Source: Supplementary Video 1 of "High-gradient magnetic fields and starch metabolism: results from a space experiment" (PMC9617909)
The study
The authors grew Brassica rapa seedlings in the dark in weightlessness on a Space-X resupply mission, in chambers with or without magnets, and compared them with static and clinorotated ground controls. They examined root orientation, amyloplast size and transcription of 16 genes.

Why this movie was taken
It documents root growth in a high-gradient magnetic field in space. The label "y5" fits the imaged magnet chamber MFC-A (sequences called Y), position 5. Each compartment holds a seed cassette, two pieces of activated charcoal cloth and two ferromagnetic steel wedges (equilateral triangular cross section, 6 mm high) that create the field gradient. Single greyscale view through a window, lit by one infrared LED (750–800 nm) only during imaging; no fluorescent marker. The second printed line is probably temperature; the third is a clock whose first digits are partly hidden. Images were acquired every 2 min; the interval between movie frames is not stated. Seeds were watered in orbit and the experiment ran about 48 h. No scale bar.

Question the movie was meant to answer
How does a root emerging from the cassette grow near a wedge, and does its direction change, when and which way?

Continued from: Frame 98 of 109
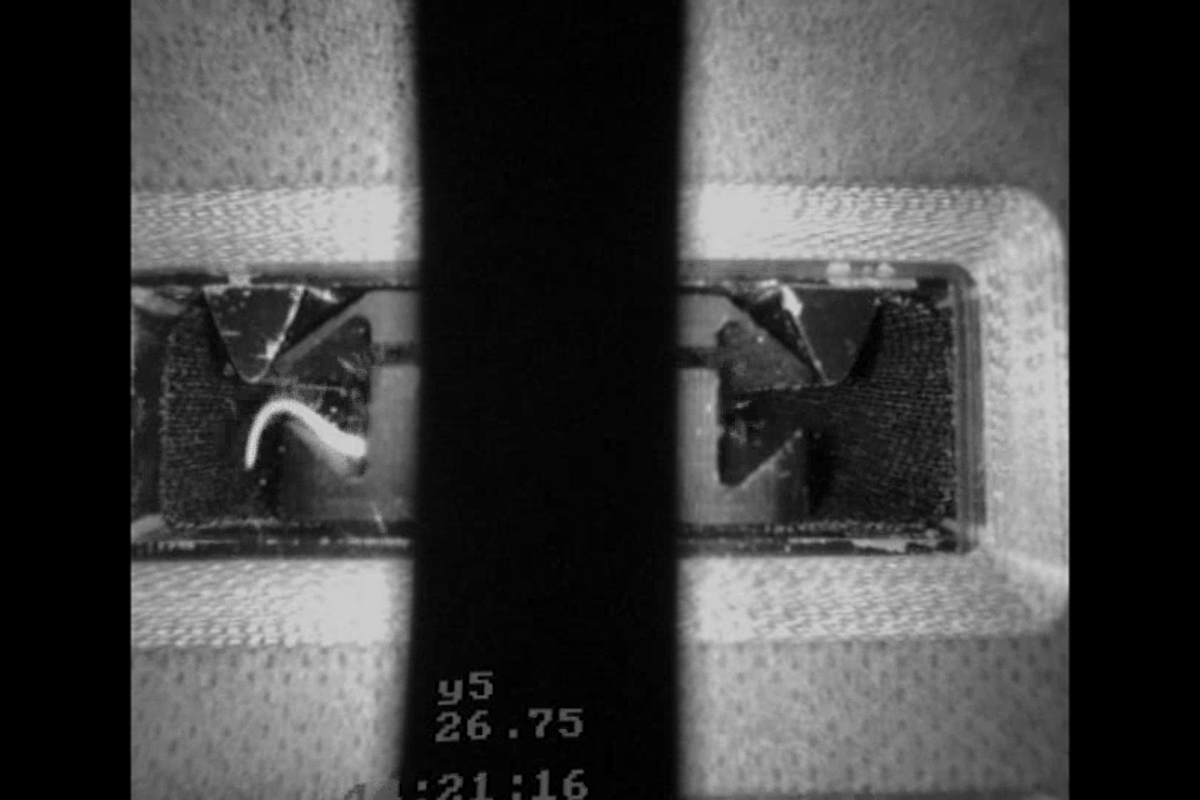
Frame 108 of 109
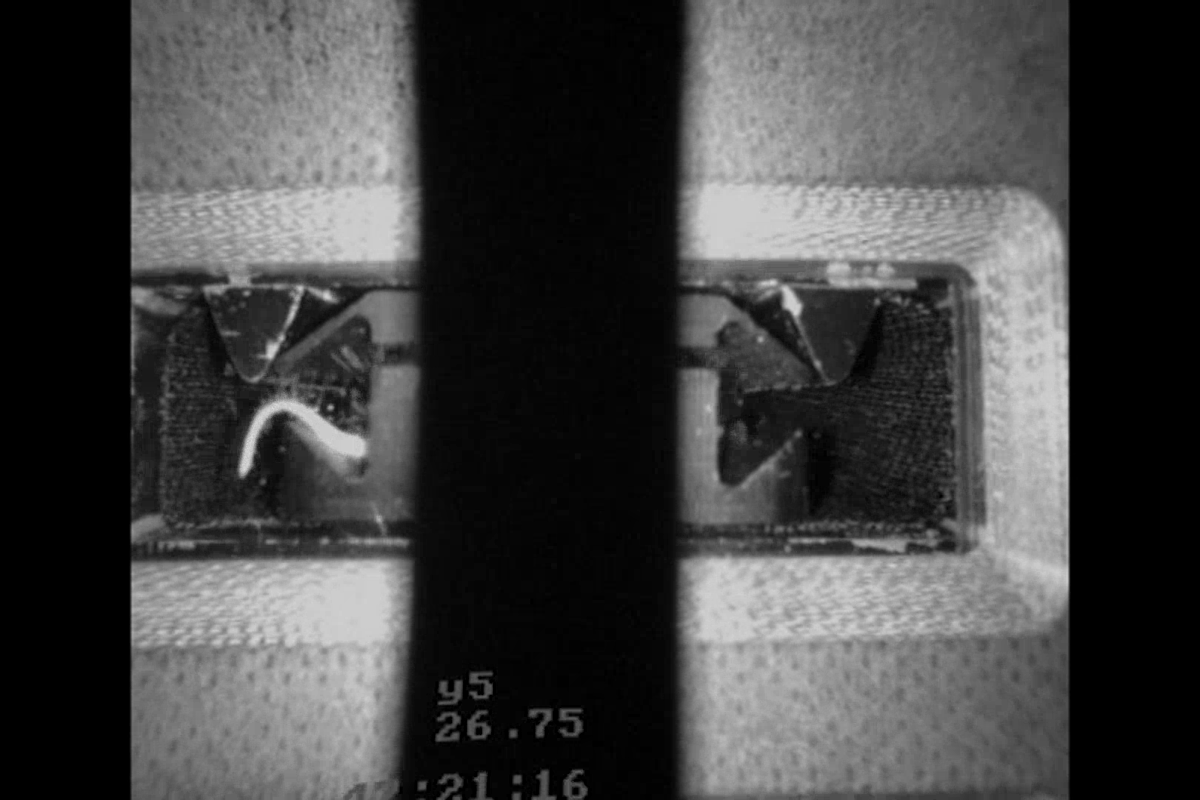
The root is still elongating away from the wedge, but slowly. Over three hours on the clock its apex advances about 0.7 mm, near 0.25 mm per hour in projection, and ends about 6 mm from the wedge point. The steady creep argues against complete arrest, but not against contact or growth out of the image plane.

The apex leans slightly outward again, its heading easing from about 80 to roughly 75 degrees, while the older arm and crest keep their angle. With little magnetic bias expected this far out, self-straightening is a likely cause. A fine fringe, probably root hairs, now also stands out along the arch's crest and reaches the thin edge facing the wedge, supporting the view that those cells have matured and fixed the bend.

Overall, the root approached the wedge, then turned away and largely kept that course, consistent with magnetically displaced amyloplasts steering auxin. One root without a magnet-free comparison cannot prove it. The other cassette shows no traceable root; its thin bright strand lasts most of the interval and is gone by the end, so it was probably moisture or a hair rather than a growing root.

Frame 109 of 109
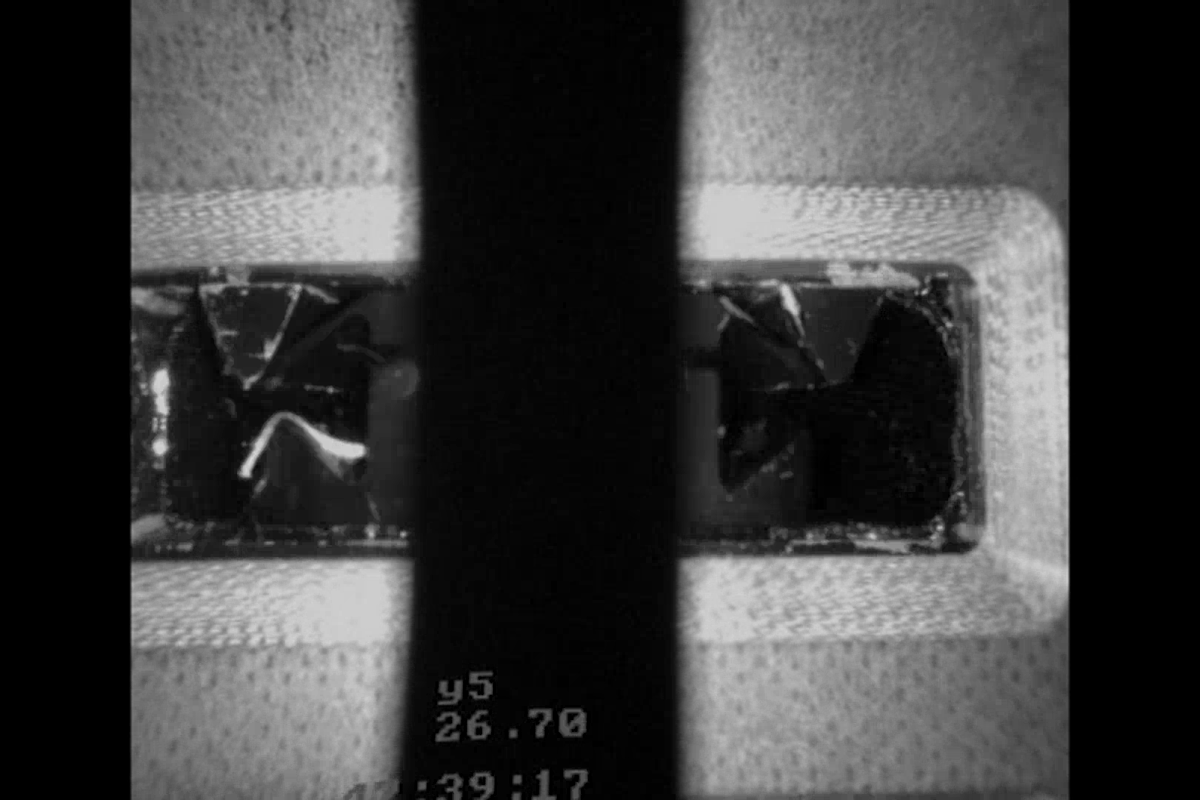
The root has probably just been flooded with liquid, so this change is physical handling, not growth. The elapsed-time clock reads about 47 h 39 min, 18 minutes after the previous frame and close to the end of the planned 48-hour run. The study measured amyloplasts and transcripts, which requires preserved tissue, so the liquid is plausibly fixative, though the movie cannot identify it. In that step the cloth darkens in both compartments, a round bubble-like body appears at the cassette and the root loses its halo.

The apex stays almost where it was, but the crest sits roughly 0.6 mm farther from the wedge and the arm beyond it is straighter, its heading easing from about 75 to 60 degrees. At 0.25 mm per hour, growth could not reshape mature tissue so quickly. Fluid pushing a flexible root, turgor loss or altered refraction are likelier causes. The crest fringe vanishes, as root hairs would if wetted flat or optically matched, but so would droplets, so its loss does not decide what the fringe was.

The tropic record should therefore end at the previous frame: approach, then a turn away.

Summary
The germinating Brassica root lengthens as meristem divisions feed an elongation zone and bends when its flanks grow unequally. On Earth, sedimenting starch-filled amyloplasts in the root cap bias auxin and so direct bending. In weightlessness, a steep magnetic gradient should push these diamagnetic bodies toward weaker field instead.

Hours count from the first frame; the printed clock counts elapsed time and starts at 18 h. No root showed at 6.6 h (frame 29). One radicle emerged at about 9 h (frame 38), grew nearly straight at about 0.6 mm per hour, then tilted toward the wedge. By 17.6 h (frame 69) its newest tissue had flattened and was heading less toward the wedge. It came within about 1.2 mm of the wedge point near 21 h, slowed, hooked away by 22 h (frame 84), and by 26.3 h (frame 98) grew about 80 degrees from the cassette's outward direction. It then crept at about 0.25 mm per hour until 29.3 h. Probable flooding, perhaps with fixative, changed its posture at 29.6 h (frame 109), near the planned end of the run. The other cassette never showed a traceable root, although a pale granular patch swelled at its mouth from about 18 h and collapsed after 22 h.

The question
The movie answers this partly. It clearly shows that the root changes direction: it first tilts toward the wedge (mainly frames 47–54), its apex begins flattening at about frame 64, turns decisively away by frame 84, and nearly completes the turn by frame 98. The turn's direction and its timing near the wedge fit amyloplasts displaced toward weaker field, with auxin slowing growth on the flank facing away from the wedge. In the companion movie, taken during clinorotation, a root beside such a wedge also tilts toward it first and then hooks away, so the sequence is not unique to this root. That root's heading later swung back outward before bending away again.

The cause is not established. Amyloplasts and auxin are unseen, only one root grew into view here, depth is lost, and no magnet-free root is shown in either movie. Contact is a serious rival: this root slowed and turned with its crest about 0.4 mm from a thin edge between wedge and cassette, and the clinorotated root reached a similar edge just before hooking. Obstacle avoidance also bends Arabidopsis roots through auxin asymmetry (PMC6972528). Moisture or nutation could contribute. Frame 109 should be excluded because its shape change is probably mechanical or optical.

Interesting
First, the root steepened toward the wedge before turning away. Magnetic repulsion does not predict this. The base flattened while the middle steepened, so pushing or pivoting at the cassette mouth is possible, as are moisture or spontaneous curvature in weightlessness. I am fairly sure of the bend, unsure of its cause. Nonmagnetic wedges of the same shape, starchless mutants and two-angle imaging would separate these.

Second, elongation slowed to about 0.25 mm per hour near the wedge, recovered to 0.8–0.9 during the turn, then fell to 0.25 again. Growth may have slowed through contact, limited water or oxygen, or depleted reserves, or the root may have left the image plane. Confidence in true slowing is low to moderate. Three-dimensional tracking of surface marks, with oxygen and moisture measurements, would test it.

Third, a fringe appeared on mature tissue, most visibly on the wedge-facing side. Root hairs are likely: the fringe shows fine parallel strands, and the companion movie shows similar strands on both flanks of its root. The bright cassette slope may simply hide the other side here, so one-sidedness is uncertain; some specks may be droplets. Confidence in hairs is moderate. Higher-resolution imaging, a hairless mutant and controlled humidity would decide.

